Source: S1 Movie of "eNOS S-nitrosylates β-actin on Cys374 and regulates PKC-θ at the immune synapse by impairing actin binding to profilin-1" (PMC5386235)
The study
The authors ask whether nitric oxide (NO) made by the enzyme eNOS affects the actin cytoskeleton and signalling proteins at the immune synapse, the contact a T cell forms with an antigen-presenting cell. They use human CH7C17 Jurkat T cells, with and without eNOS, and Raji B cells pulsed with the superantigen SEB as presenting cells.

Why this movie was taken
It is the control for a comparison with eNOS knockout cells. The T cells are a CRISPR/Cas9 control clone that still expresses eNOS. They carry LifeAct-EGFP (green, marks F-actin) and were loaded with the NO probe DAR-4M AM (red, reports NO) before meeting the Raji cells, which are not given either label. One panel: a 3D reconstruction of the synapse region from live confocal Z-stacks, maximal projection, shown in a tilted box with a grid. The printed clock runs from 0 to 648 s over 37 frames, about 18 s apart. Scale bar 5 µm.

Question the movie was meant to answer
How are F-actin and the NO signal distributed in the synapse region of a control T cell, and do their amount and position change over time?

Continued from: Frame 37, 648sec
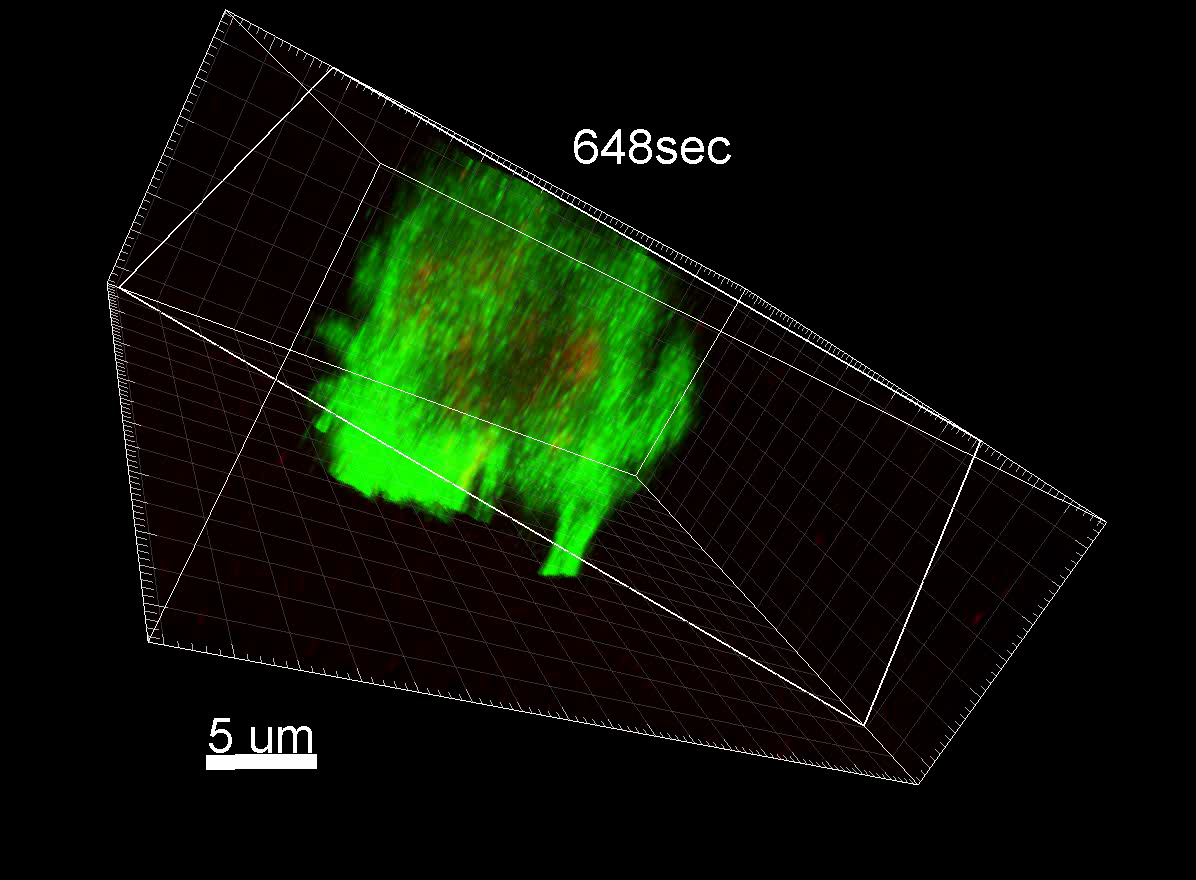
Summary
In T cells generally, receptor signalling at the synapse drives actin polymerisation and calcium entry, and calcium-calmodulin activates eNOS. NO may then modify proteins near the actin network. Here a control T cell starts compact, about 12 µm wide, with uneven F-actin and NO signal mainly to one side (0 s). It spreads by broad lobes to about 15 µm by 54 s and 19 µm by 126 s, while its centre thins. By 180 s its actin forms a lopsided horseshoe with NO signal inside. From 234 s that signal forms a broken ring around a dim core, which separates into groups from about 522 s. Lobes grow and withdraw within tens of seconds, probably through Arp2/3-driven growth and myosin-driven retraction, while width stays mostly at 18-21 µm. F-actin partly fills the faint side by 378 s, the margin splits by 486 s, compacts by 540 s, then splits again. By 648 s F-actin is dense in one lower lobe beside a narrow stalk. A second labelled T cell passes through at 198-234 s.

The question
F-actin is concentrated in an uneven, often incomplete margin, while the NO signal lies mostly in the thinner interior. Actin's position changes strongly (0, 180, 252, 486 and 648 s). Its imaged amount more than doubles between 18 and 126 s, then changes little as it shifts between lobes. The NO signal drops by almost half at 18 s as the cell shifts, then rises nearly threefold by about 306 s and stays near that level. It lies inside the growing margin by 54 s, forms patches by 180 s and a broken ring by 234-252 s, and keeps its main patch to the end. The two are best separated around 108-126 s and overlap more by 648 s.

The movie answers this partly. The contact face is unseen, a maximal projection gives relative rather than absolute amounts, and DAR-4M reports accumulated NO. It is one cell and cannot show what eNOS does. In the companion knockout movie the NO signal is barely above background, so most of the signal here probably depends on eNOS if both were shown with the same settings; that cell also forms an actin rim around a thin centre.

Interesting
First, the NO signal grows by roughly a third between 126 and 306 s while the imaged F-actin stays level, and a compact patch persists against the actin's inner edge from 180 s to 648 s. It could be product accumulating at the Golgi, where T-cell eNOS is reported (PMC11678294), or labelled organelles moving into the volume. I am confident of the rise and the patch, but not of their cause. Imaging a Golgi marker with DAR-4M, with an eNOS inhibitor added before contact, would test this.

Second, outgrowth alternates between flanks: one sheet withdraws 2-3 µm as the opposite lobe advances about 2 µm (378-414 s). The lobes may compete for actin regulators or membrane tension. I am moderately sure of the alternation, less of the cause. Edge-velocity maps with Arp2/3 or myosin inhibition would test it.

Third, one lower lobe narrows into an actin stalk by 648 s. It could be an anchored retraction strand. I am unsure, because it appears late and may be cut by the stack. Longer imaging with labelled Raji membrane and LFA-1 would show whether it is attached.

